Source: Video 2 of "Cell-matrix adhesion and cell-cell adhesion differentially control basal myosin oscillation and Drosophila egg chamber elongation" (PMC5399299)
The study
The authors image the basal side of the follicle cells, the single-layered epithelium around the germline cysts of the Drosophila egg chamber. Earlier work had shown that basal myosin II is pulsatile in these cells at stages 9 to 10. They alter cell-matrix or cell-cell adhesion and examine Rho1, ROCK, myosin II, F-actin and tissue shape.

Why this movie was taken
It shows a follicle cell expressing RNAi against β-Integrin, a cell-matrix adhesion protein, in a dissected, cultured, slightly compressed egg chamber; a wild-type cell is filmed separately. ROCK-GFP reports the kinase ROCK and MyoII-mCherry reports the myosin II regulatory light chain. Left panel: merge, ROCK green and MyoII red; middle: ROCK alone, grey; right: MyoII alone, grey. Confocal, focal plane about 1 µm beneath the basal surface. One frame every 30 s, clock in minutes from 0' to 15'. Scale bar 5 µm.

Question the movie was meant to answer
In a follicle cell with β-Integrin knocked down, how strong are the basal ROCK and myosin II signals, where are they, and do they change over time?

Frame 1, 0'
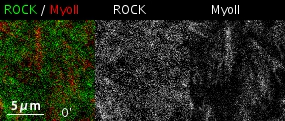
Follicle cells enclose the germline cysts as a one-cell-thick epithelium, with their basal surface resting on a basement membrane. On that side, parallel actin bundles are anchored to the matrix through integrins. Rho1 activates ROCK, which promotes phosphorylation of the myosin regulatory light chain, so myosin II assembles on the bundles and pulls. Earlier work showed that at stages 9 to 10 this basal myosin rises and falls in pulses, and the resulting tension around the chamber's girth helps it elongate. Here RNAi lowers β-Integrin, which tests whether ROCK and myosin II still gather and pulse at the basal cortex when matrix anchorage is weakened.

At the start, the cell keeps some basal myosin II, but it is sparse: one bundle about 6 µm long stands out, with fainter, patchier streaks running roughly alongside or obliquely and nearly empty cortex between them. These streaks probably mark myosin on remaining actin bundles, though F-actin is not labelled. ROCK is spread as weak, grainy signal, somewhat stronger toward the cell's far side than in the middle and with no enrichment along the main myosin bundle. A diffuse frame alone does not show poor ROCK recruitment, because the separately filmed wild-type cell also has diffuse medial ROCK between its pulses. What matters is whether a medial ROCK pulse ever forms here.

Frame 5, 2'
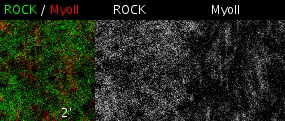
The cell is redistributing its sparse basal myosin rather than building it up in a concerted pulse. The one prominent bundle stays distinct for the first half minute, then weakens and breaks up, so that by 2' only a short, fainter stretch remains. From about 1', thinner myosin streaks show beside and beyond its fading end, while the patchy group across the cell persists with shifting detail. Because that group remains, and total basal myosin hardly changes, bleaching alone does not easily explain the loss. Myosin filaments are probably disassembling locally and reassembling on neighbouring actin, although poorly anchored bundles sliding or tilting out of the thin focal plane would look similar.

ROCK stays diffuse and grainy over the bundles and is lowest in the middle of the cell. It is stronger toward the far side, where a small ROCK patch stands out near 1.5' beyond the fading bundle's lower end, away from any clear myosin gain. ROCK is therefore not concentrated where myosin is changing, and its remaining accumulation may lie near the cell's edge, although no border is labelled. Two minutes is too short to rule out a slow oscillation.

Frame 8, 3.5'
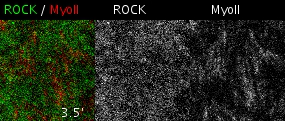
The cell reloads part of its basal myosin, but only locally. From 2.5' two thin, roughly parallel streaks become distinct within the patchy group. Myosin then gathers on the lower part of one of them, which is thicker and brighter by 3.5', while a faint oblique strand near the group's other end, already traceable at 2.5', becomes more continuous. Across the cell, what is left of the original prominent bundle shrinks to a small remnant beside a diffuse patch. Such opposite changes fit bundles gaining and losing myosin filaments independently, rather than one pulse sweeping the basal cortex. Because the brightening bundle keeps nearly the same place, myosin assembling on existing actin is a likely cause; in wild-type follicle cells basal myosin exchanges with the cytoplasm and hardly moves sideways [PMC5865161]. A bundle settling into the focal plane could add to it.

ROCK stays diffuse, with no enrichment along the brightening bundle. Low, unconcentrated ROCK activity may suffice for this modest loading, or another myosin kinase may contribute; the noise could also hide a small ROCK rise.

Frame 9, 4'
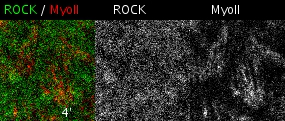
The cell is now loading myosin at several basal sites at once, the closest thing so far to a concerted rise. The bundle that was brightening at 3.5' now spreads at its lower end into a broad patch of several short, splayed streaks, with a separate myosin spot beside it. Across the cell, the remnant of the original bundle extends again, now obliquely, toward the neighbouring diffuse patch. This weakens my earlier reading that the bundles behave independently: they may share a weak, uneven pulse. New filaments assembling on several actin bundles probably explain the gain, although contraction could also be gathering loosely anchored bundles together, and a small focus shift could brighten several sites together.

ROCK also rises slightly, by about a tenth, across the whole basal cortex rather than on the myosin cluster. The exception is a compact patch at the cell's far side, below the lengthening remnant, near where a small patch showed at 1.5'. A weak, spread-out ROCK rise could therefore be helping the myosin gain, but it does not single out the sites that load, and a focus change would raise both signals too.

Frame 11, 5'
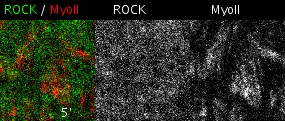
The cell keeps loading basal myosin at separate sites, supporting a weak, uneven pulse rather than independent flickers. The cluster's splayed streaks merge by 4.5' into a denser patch that takes in the neighbouring spot, and by 5' it is a broad mass with a bright core, holding roughly twice its myosin at 2'. Meanwhile the oblique strand thickens and brightens, the bundle across the cell gains myosin along its lower half, and small patches strengthen near the cluster. New filaments are probably assembling on several bundles, while contraction may be drawing poorly anchored ones together in the cluster, where the parallel order blurs. The gain builds over a minute and leaves the cortex between sites dark, so a focus shift alone is less likely, though a slow drift remains possible.

ROCK does rise with myosin, but weakly and everywhere: its overall basal level peaks at 4.5', about a fifth above the first minutes, half a minute before myosin is highest. It forms no patch on the cluster; its only compact focus stays at the far side. In wild-type follicle cells ROCK leads myosin by about a minute [PMC5865161], so this may be a remnant of that rhythm without medial concentration, although both signals could also share a focus change.

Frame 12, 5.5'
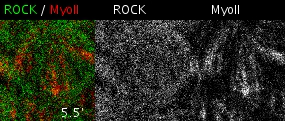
The cell starts to unload its largest myosin cluster while the oblique strand still gains, so the weak pulse seems to be passing its peak at different times in different places. The cluster loses about a fifth of its myosin within 30 s: the broad mass of 5' loses its flanks, leaving a compact bright core with thin, roughly parallel streaks running away from it. Meanwhile the oblique strand brightens further toward its outer end, and the bundle across the cell sharpens into a longer line with a fainter streak beside it. Myosin filaments are probably disassembling at the cluster's edges, uncovering the bundles they had blurred together. Sideways relaxation or tilting of poorly anchored bundles is possible too, but a uniform focus change would not easily dim one site while brightening another.

ROCK's overall basal level drops back to where it was before the rise, as the cluster unloads. It stays diffuse over the core and the strand, and is slightly stronger only toward the cell's edges. The general ROCK level therefore roughly accompanies the cluster's gain and loss, while its distribution does not mark where myosin sits.

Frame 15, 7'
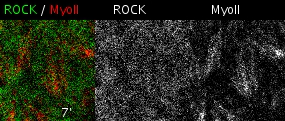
The cell has partly unloaded myosin from its main basal sites, which fits the falling phase of a weak, uneven pulse, but none of them empties. The cluster goes first: at 6' its remaining myosin lies on a few separate, roughly parallel streaks, and by 7' its core has lost about a third of its 5' signal and is hazy. The oblique strand peaks later, at 6', then loses its inner length, while a compact spot at its outer end stays bright. The bundle across the cell thins by 6.5' and is fainter at 7', after the diffuse patch beside it fades. Filament disassembly as myosin is dephosphorylated probably explains this. The strand could also be contracting toward its outer end, or tilting out of focus. Small patches beyond the cluster stay bright, arguing against bleaching or uniform defocus.

ROCK stays diffuse, apart from a patch near the bundle's lower end at 6.5' and 7', in the same place as at 4' to 4.5'. It is therefore a recurring ROCK focus rather than noise. Myosin beneath it stays level. The focus could sit at a cell edge or corner, or in a neighbouring cell.

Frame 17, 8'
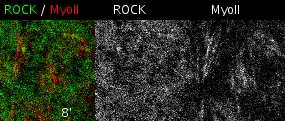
The cell is starting to reload one basal bundle as the other sites weaken, so its basal cortex never falls silent all at once. The bundle across the cell is dim and fuzzy at 7.5', then sharpens by 8' into a thin, bright myosin line with a fainter streak beside it. The oblique strand shows two thin parallel streaks running inward from its bright outer spot at 7.5', then fades to a hazy patch. The cluster holds its myosin to 7.5' before thinning into short, separate streaks, and the small patches beyond it dim. Filaments are probably assembling on one bundle and disassembling elsewhere, although bundles tilting through the focal plane could contribute.

The recurring ROCK focus at the bundle's lower end is at its strongest so far at 7.5', then weakens by 8'. Myosin directly beneath it does not rise, and the bundle sharpens mainly higher up, so this is weak evidence that ROCK triggers the reloading. ROCK in wild-type follicle cells starts at the basal cell junctions and then spreads inward [PMC5865161]; here the focus fades without visibly spreading along the bundle.

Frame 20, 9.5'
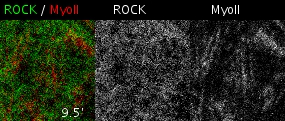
The cell now shifts its myosin loading to the oblique strand while the other main sites decline, so the basal sites still pulse out of step. From the hazy patch of 8', the strand sharpens by 8.5' and becomes a dense, thick band by 9' to 9.5'. It never emptied: it kept most of its myosin through 7.5' and only dipped at 8'. The new band also lies further inward, so myosin is probably shifting onto a neighbouring part of the strand rather than firing again after a silent interval. The bundle across the cell peaks at 8', splays by 8.5', then dims to thin streaks, while the cluster briefly compacts before thinning to one or two streaks. These opposite changes argue against a uniform focus shift and suggest local myosin assembly and disassembly.

ROCK is broadly enriched beside the strand from 8.5' to 9.5', together with the myosin gain rather than clearly before it. The same side of the cell carried slightly more ROCK than the middle from the first minute, so this is best read as a small rise on a standing band, perhaps at a cell margin. Most of the basal cortex remains diffuse.

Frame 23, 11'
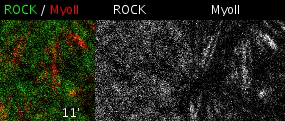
The cell gathers myosin along the cluster's line and into a small spot beyond it. The line's gain is mostly between 10.5' and 11', when the bundle, the strand and short streaks near the lower margin also sharpen together. Total basal myosin hardly changes, so part of this joint sharpening is probably the plane settling onto the bundles rather than a second concerted pulse.

The spot gives the clearest ROCK association so far, but ROCK does not clearly precede the myosin. Hazy myosin was already gathering there by 8.5' to 9.5', with ROCK slightly raised; a compact ROCK patch then peaks at 10', and myosin condenses beside it by 11' without a further rise in total. Local ROCK activity may therefore have promoted contraction or compaction of myosin already present, with about the one-minute delay known from wild-type cells [PMC5865161], though one event cannot prove cause.

The oblique strand stays loaded but shortens into a dense rod about 3 µm long as its outer end withdraws, possibly contracting on weak anchorage or tilting out of focus. ROCK is not enriched along this rod or the cluster's line, so visible ROCK accumulation does not accompany every myosin gain.

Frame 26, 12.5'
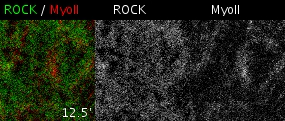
The cell unloads most of its basal myosin again, with one site holding out. The ROCK-associated spot goes first, largely gone by 11.5', so that loading was brief. The bundle across the cell sharpens into two streaks at 11.5' to 12', then fades to haze. The oblique strand lengthens and thins by 11.5', which makes tilt or focus a likelier cause of its short form at 11' than contraction, then dims to a faint patch by 12.5'. The cluster's line shortens into a compact bright core, and a new streak appears near the neighbouring margin. Disassembly out of step between sites probably continues, but the streaks blur together and hazy myosin now curves around dark cortex. The pattern changes most abruptly between 12' and 12.5', so the plane may have drifted toward lateral cortex, exaggerating the loss.

The ROCK focus at the cell's far side, by the bundle's lower end, is present again from 11.5' and strengthens to 12.5' while the bundle above it fades. The same place showed ROCK at 4' to 4.5', 6.5' to 7.5' and 10'. Its recurrence looks real, but it does not predict when the bundle loads.

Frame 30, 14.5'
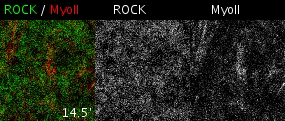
The cell reloads the bundle across from the cluster, so its basal myosin starts another local rise instead of shutting down. Hazy at 12.5', the bundle sharpens briefly at 13', blurs again, then resolves into thin parallel myosin streaks by 14', one of them long and distinct at 14.5'. It was last sharp near 12', and before that near 8', so its reloading recurs but is irregular. The cluster holds its myosin, thickening into a rod by 14', then thinning above a retained lower core. A short streak appears at the neighbouring margin by 14' and brightens. No dense oblique strand re-forms; instead the curved haze where it had been breaks up, while diffuse myosin spreads over cortex below it that had been dark. Filaments are probably assembling on separate bundles, but several sites sharpen together at 14', so the focal plane may have moved back basally, revealing streaks hidden at 12.5'.

ROCK's far-side focus persists to 13.5', then sinks into diffuse grain. It lies near the bundle's lower end, whereas the sharpest myosin forms higher up, so a ROCK lead here is weak. ROCK does not concentrate along the cluster either.

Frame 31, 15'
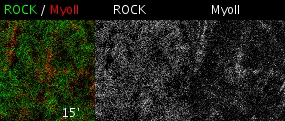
The cell is unloading and loosening the cluster while the bundle across it stays loaded, so its basal sites are still out of step when the movie ends. The cluster's compact lower core at 14.5' gives way within 30 s to a broader, hazier myosin patch with only a faint upright streak. The bundle keeps its thin myosin line and lower patch, and the short streak at the neighbouring margin persists, so uniform defocus is unlikely. Filaments are probably disassembling in the cluster, although weakly anchored bundles could also be splaying or tilting.

ROCK stays diffuse, with faint clumps that match neither the bundle nor the fading core. Over 15 minutes this cell's basal myosin is sparse and patchy but still fluctuates, locally and irregularly, while medial ROCK never rises above its surroundings. In the separately filmed wild-type cell, medial ROCK more than triples in a dense patch and myosin over it peaks a minute later. That contrast fits integrin adhesion helping to concentrate ROCK over the medial bundles. Absolute levels cannot be compared without matched settings, and this is one cell of each kind.

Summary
Follicle cells pull on the basement membrane through basal actin bundles. Integrins anchor these bundles, and myosin II, activated by Rho1 and ROCK, contracts them. With β-Integrin knocked down, this cell still loads and unloads basal myosin, but at scattered sites separated by nearly empty cortex. The one prominent bundle at 0' weakens by 2'. Myosin then builds at several sites from 4' to 5', most strongly in a cluster of splayed streaks, in the only clear concerted rise; total basal myosin increases by about 40% over the first minutes, then partly declines by 7'. Later changes are staggered: the bundle across the cell at 8', the oblique strand at 8.5' to 11', the cluster's line and a small spot at 11', and the bundle again near 12' and 14'. By 15' the cluster is hazy while the bundle persists. ROCK stays weakly and broadly spread, rising slightly everywhere near 4.5', with a small focus that recurs at the cell's far side. Filament assembly and disassembly on existing bundles probably drive the myosin changes, although tilting or focus drift contributes, especially at 11' and 12.5'.

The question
Largely answered for pattern, not for absolute strength. ROCK is diffuse and never concentrates over the medial bundles. Its compact sites are a recurring focus by the bundle's lower end (4' to 4.5', 6.5' to 7.5', 10', 11.5' to 13.5') and a patch beside one myosin spot at 10' to 11'; one margin also carries slightly more ROCK throughout. Myosin is sparse and patchy, on short streaks and local clusters, and fluctuates irregularly: no regular period is established. In the wild-type movie, medial ROCK more than triples in a dense patch by 6', myosin peaks at 7', and broad parallel bundles fill. The missing medial ROCK pulse is therefore the clearest difference. Display settings may differ, so levels cannot be compared directly, but published work reports lower basal myosin and shorter oscillation periods after integrin reduction [PMC7263567].

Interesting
First, myosin sites rise and fall out of step, as at 9.5', when the oblique strand loads while the cluster declines. Weak anchorage may uncouple bundles that normally share tension; integrin-null follicle cells also pulse more stochastically than controls [PMC7263567]. I am moderately sure of the asynchrony, but cell borders are unmarked, so some sites may belong to neighbours. A membrane marker and site-by-site correlation would test this.

Second, ROCK recurs in a focus that may lie at a cell edge but does not visibly spread to the medial bundles, whereas in wild-type cells pulses start at junctions and move inward [PMC5865161]. Integrin adhesion may be needed to spread or hold ROCK medially. Confidence is low to moderate, because the focus could belong to a neighbour; tracking ROCK with a junction marker, and restoring integrin, would help.

Third, some myosin streaks lie obliquely or splay (4', 11'), perhaps because poorly anchored bundles lose alignment or slide. Confidence is low to moderate, since tilt could mimic this; imaging F-actin and residual adhesions in z-stacks would help.

